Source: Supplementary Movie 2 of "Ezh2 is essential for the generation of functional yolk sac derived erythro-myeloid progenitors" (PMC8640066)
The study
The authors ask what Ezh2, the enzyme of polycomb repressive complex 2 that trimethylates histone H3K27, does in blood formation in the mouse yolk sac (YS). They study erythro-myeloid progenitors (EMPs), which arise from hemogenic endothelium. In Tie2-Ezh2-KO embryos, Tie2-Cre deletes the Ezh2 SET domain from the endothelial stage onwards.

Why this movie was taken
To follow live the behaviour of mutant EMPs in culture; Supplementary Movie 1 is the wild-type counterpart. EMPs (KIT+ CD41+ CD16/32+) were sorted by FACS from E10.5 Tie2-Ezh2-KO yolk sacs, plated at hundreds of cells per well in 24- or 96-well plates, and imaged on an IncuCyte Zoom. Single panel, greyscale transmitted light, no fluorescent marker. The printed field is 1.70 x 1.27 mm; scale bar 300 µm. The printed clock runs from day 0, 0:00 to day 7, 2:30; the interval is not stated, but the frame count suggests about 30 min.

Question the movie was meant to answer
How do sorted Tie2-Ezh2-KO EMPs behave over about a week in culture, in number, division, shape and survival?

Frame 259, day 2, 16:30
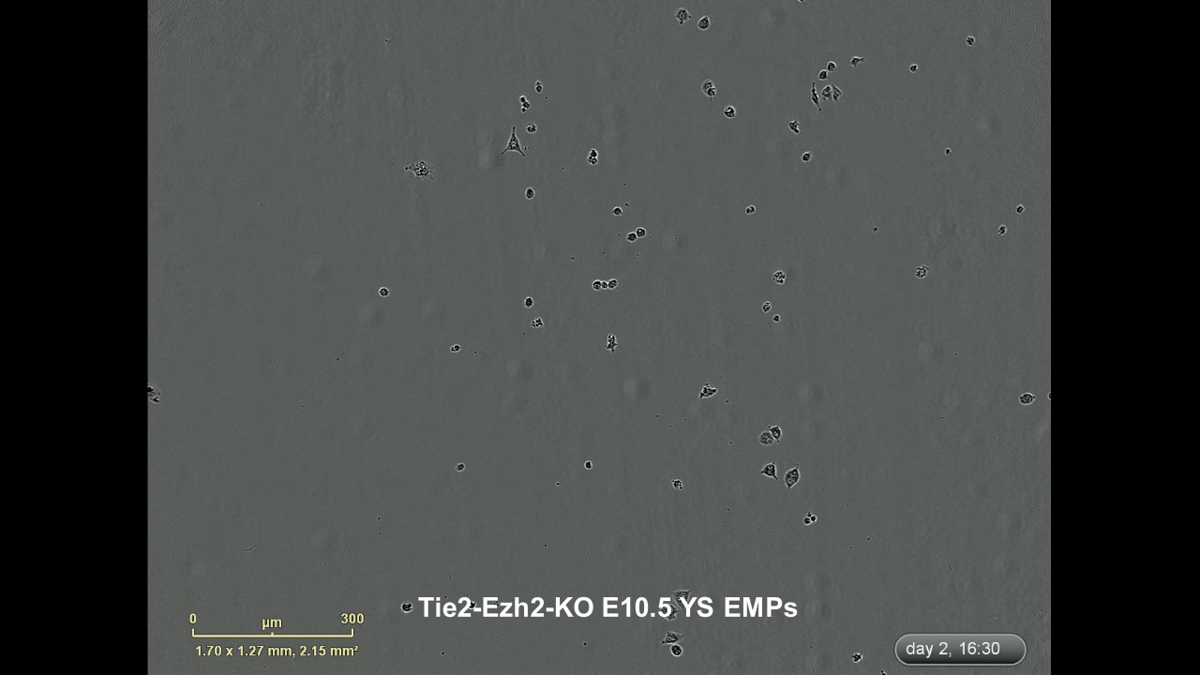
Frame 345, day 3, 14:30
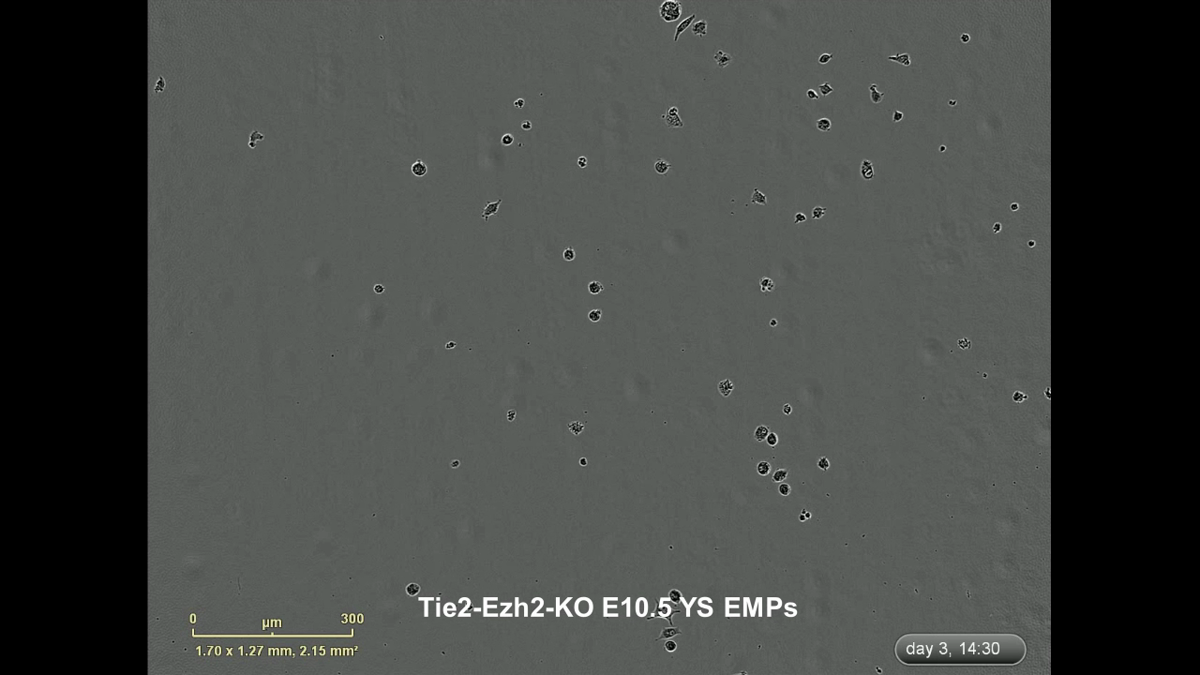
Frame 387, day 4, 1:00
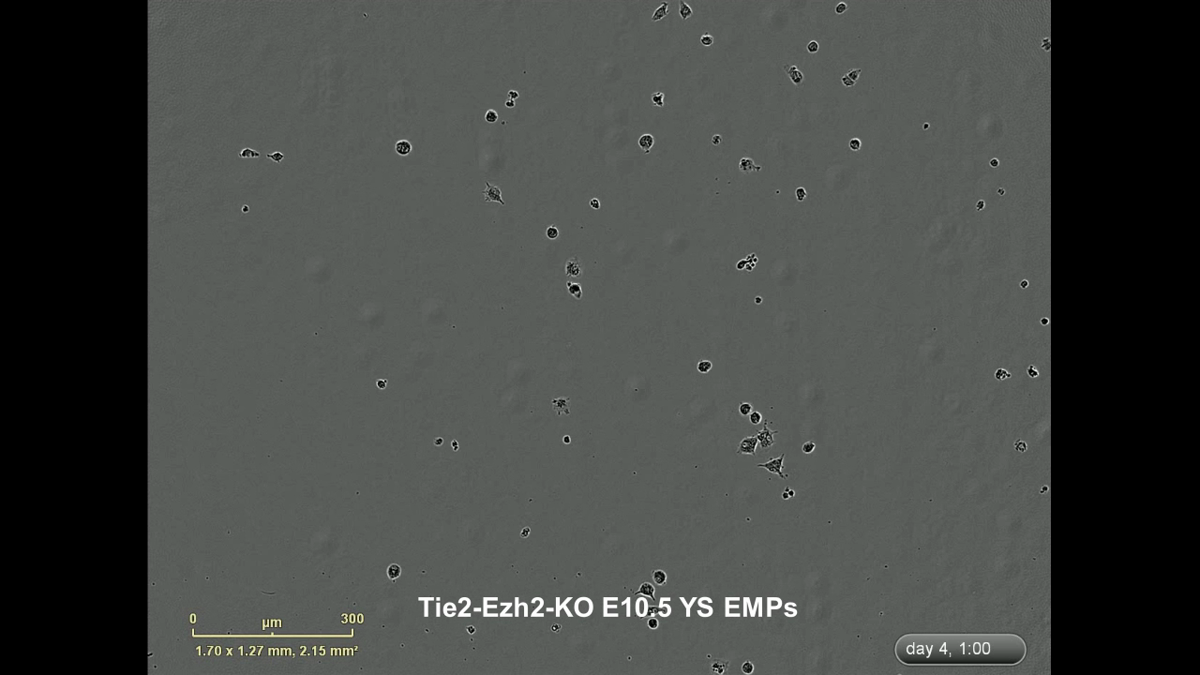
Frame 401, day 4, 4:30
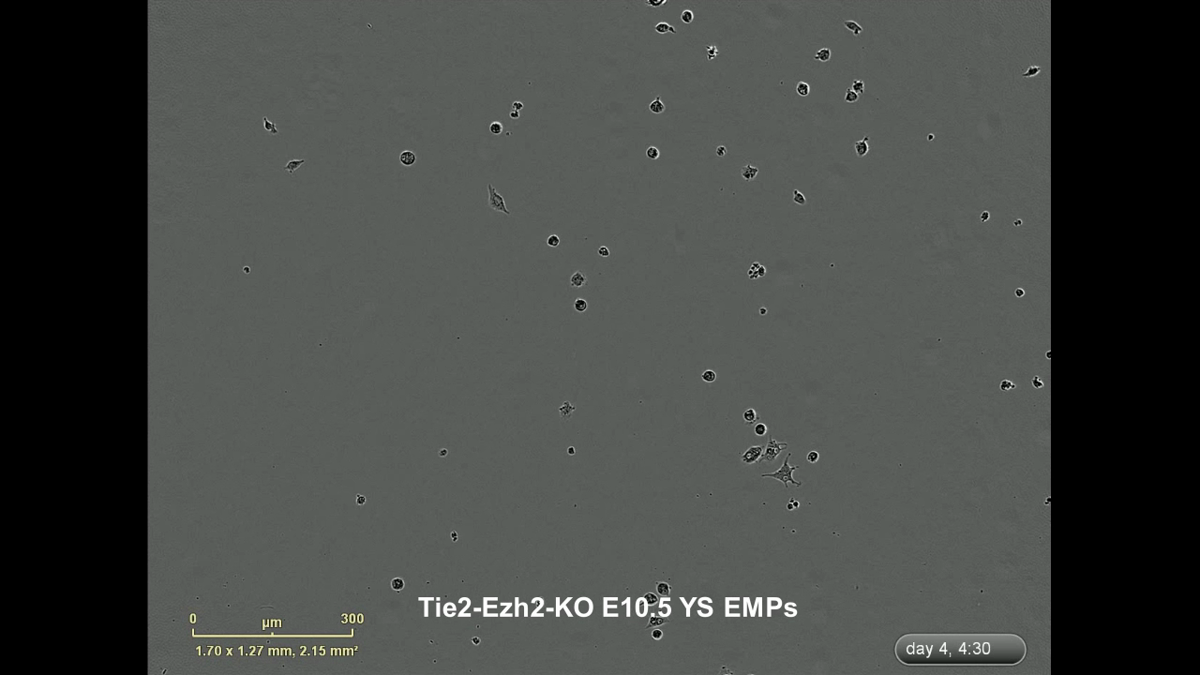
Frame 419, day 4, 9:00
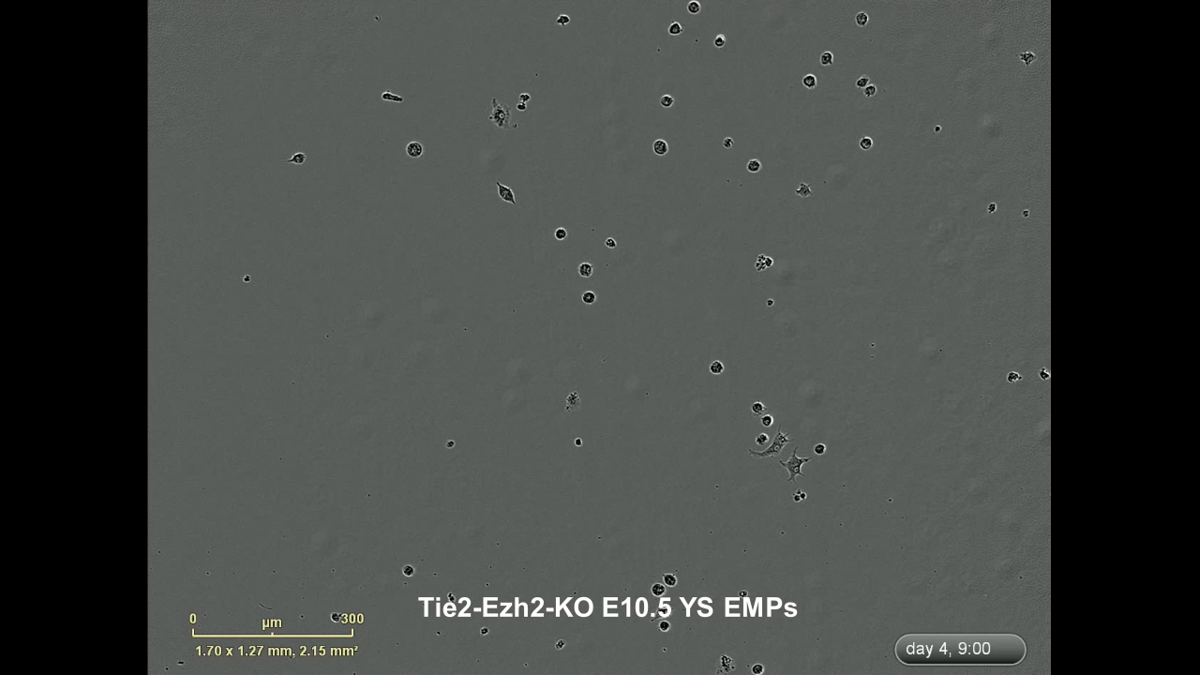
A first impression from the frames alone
Expansion ends abruptly across the population after only a few doublings, with little further loss. Seen: about six bodies reach 55-60 by day 2, 16:30, then stay near 60 and fall only to slightly under 50 by the end. The wild-type movie keeps expanding. About tenfold is roughly three doublings, fewer if immigration contributed. Inference: a stall this sharp with slow attrition looks more like cell-cycle exit than death balancing division. Because Ezh2 was deleted generations earlier, a delayed stop could reflect final dilution of H3K27me3, derepression of a cell-cycle inhibitor such as the Cdkn2a locus (a known PRC2 target in other cells), or accelerated terminal differentiation.

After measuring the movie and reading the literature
Mutant blood progenitors stop multiplying after few divisions
In one filmed field, mouse yolk-sac blood progenitors lacking Ezh2 increase to about 50 bodies and then level off gradually over days 2-3, with some dying and many still moving on day 7; the source paper already reports that these cells stop multiplying.

What cannot be shown comes first. The movie has no marker of cycling or death, and a direct test for divisions among isolated cells was insensitive: 4 splits in 147 cell-hours early, of which one or two look like mitoses, 3 in 210 at 48-97 h, none of them convincing, and 0 in 209 later. Cell-cycle exit thus remains an inference.

The plateau itself is real. Mutant objects rise from 8 to about 50 by 54-60 h, stay at 46-54 to 102 h, and end at 42-48. It is not abrupt. Doubling time lengthens from 11 h to 15, about 40 and 80 h, and smooth saturating curves fit better than a broken line. At 12-24 h the wild type also doubles in 11 h, but at 24-36 h it takes 7.5 h, so mutants lag from the second day. Early rates include cells wandering in.

The flat count hides some loss. Frozen small bodies increase from 7 at 40 h to 16 of 47 at 60 h, while active ones stay at 30-31; several came from mobile cells that shrank or blebbed. Later counts go the other way (inert 8-11, active up to 42), probably because a stage jump at 93 h broke tracks. What replaced the dead cells, division or immigration, is unresolved.

From about 100 h, turnover is low: 6 starts and 9 ends at 102-120 h, 6 and 5 at 120-138 h; retention over a day is 0.86 at 120 h. None of 15 late non-edge track starts showed a clear mitosis. At 154 h, 21 of 40 bodies still changed shape and 12 were frozen. A partly living, mostly non-multiplying remnant is the best reading for this field.

The wild type (one field) also pauses: objects fall from 292 to 221 between about 66 and 96 h with flat area, then expansion resumes. Clumping makes this uncertain. The two movies share stage jumps, so probably one run.

The paper says mutant cells 'stopped proliferating after several rounds of division' and plots it in Supplementary Fig. 3e as a gradual rise to a plateau. Fig. 1g shows no colonies from mutant cells. The authors told reviewers that the cells became apoptotic; the movie supports this for some cells only. Ezh2 loss is known to derepress Cdkn inhibitors in T cells and hepatic progenitors, but dilution of H3K27me3 or Cdkn2a is untested here.

Verdict: plateau confirmed, abruptness not, exit plausible late, mechanism untested, main finding already published.

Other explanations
1. Death balancing division throughout (about 15%): inert bodies do rise to 16 of 47 objects at 60 h, but replacement by division is not shown (0 of 3 split events at 48-97 h look mitotic), and late turnover is low.
2. A differentiation programme shared with WT (about 25% as contributor): WT objects fall from 292 (66-72 h) to 221 (90-96 h) with flat area (about 52,000-54,000 px) before re-expansion by large cells and a dense front from the left. Against: WT counts are lower bounds because cells clump; the WT stop is later and at about six-fold higher numbers.
3. H3K27me3 dilution or Cdkn2a derepression: cannot tell. GSEA for senescence is not enriched (P 0.55) and Il6 is lower, but in fresh E10.5 cells, not stalled ones.
4. Low density or a poor well alone (about 10%): starting counts are similar (8 vs 12), and pooled KO curves plateau; one well per genotype here.
5. Immigration inflating early growth, emigration hiding later growth: early is likely in part, as cells roam; late is unlikely, since the stationary fraction rises from about 0.25 to 0.9.

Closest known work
PMC8640066 (source, passages and figures opened): same result from the same movie. Left over as new: only the timing detail (gradual slowing, corpse fraction, active remnant) in one field.
PMC5879148 (opened): Ezh2 loss in CD8 T cells slows division, with apoptosis if deleted early; Cdkn2a and Cdkn1c derepressed with less H3K27me3. Same: limited proliferation by live imaging; differs: cell type, delayed division rather than a reported late stop.
PMC4143191 (opened): Ezh2 SET deletion in fetal-liver hepatic progenitors; smaller colonies, Cdkn1a/2a/2b up. Differs: non-blood, no time course.
PMC5638898 (abstract only): germinal-centre B cells, Cdkn1a-dependent G1-S block.

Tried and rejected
First tracking pass broke at 92.5 h; cause was a stage jump of about 44 px, corrected. A sharp-break model was rejected for KO; for WT counts up to 84 h the broken stick fitted best (0.094 vs 0.131), opposite to KO. My earlier claim of near-WT speed for a day and a half was withdrawn: at 24-36 h KO doubles in 15 h, WT in 7.5 h. My earlier claim that division offsets death at 36-90 h was withdrawn: the split test did not show such divisions. The split test lacks sensitivity, including in WT (5 events in 77 isolated cell-hours at 6-48 h, almost no isolated cells later). WT tracking was not possible after about 70 h; WT object counts are lower bounds. Media change as cause rejected: slowing precedes the shared 93 h jump.

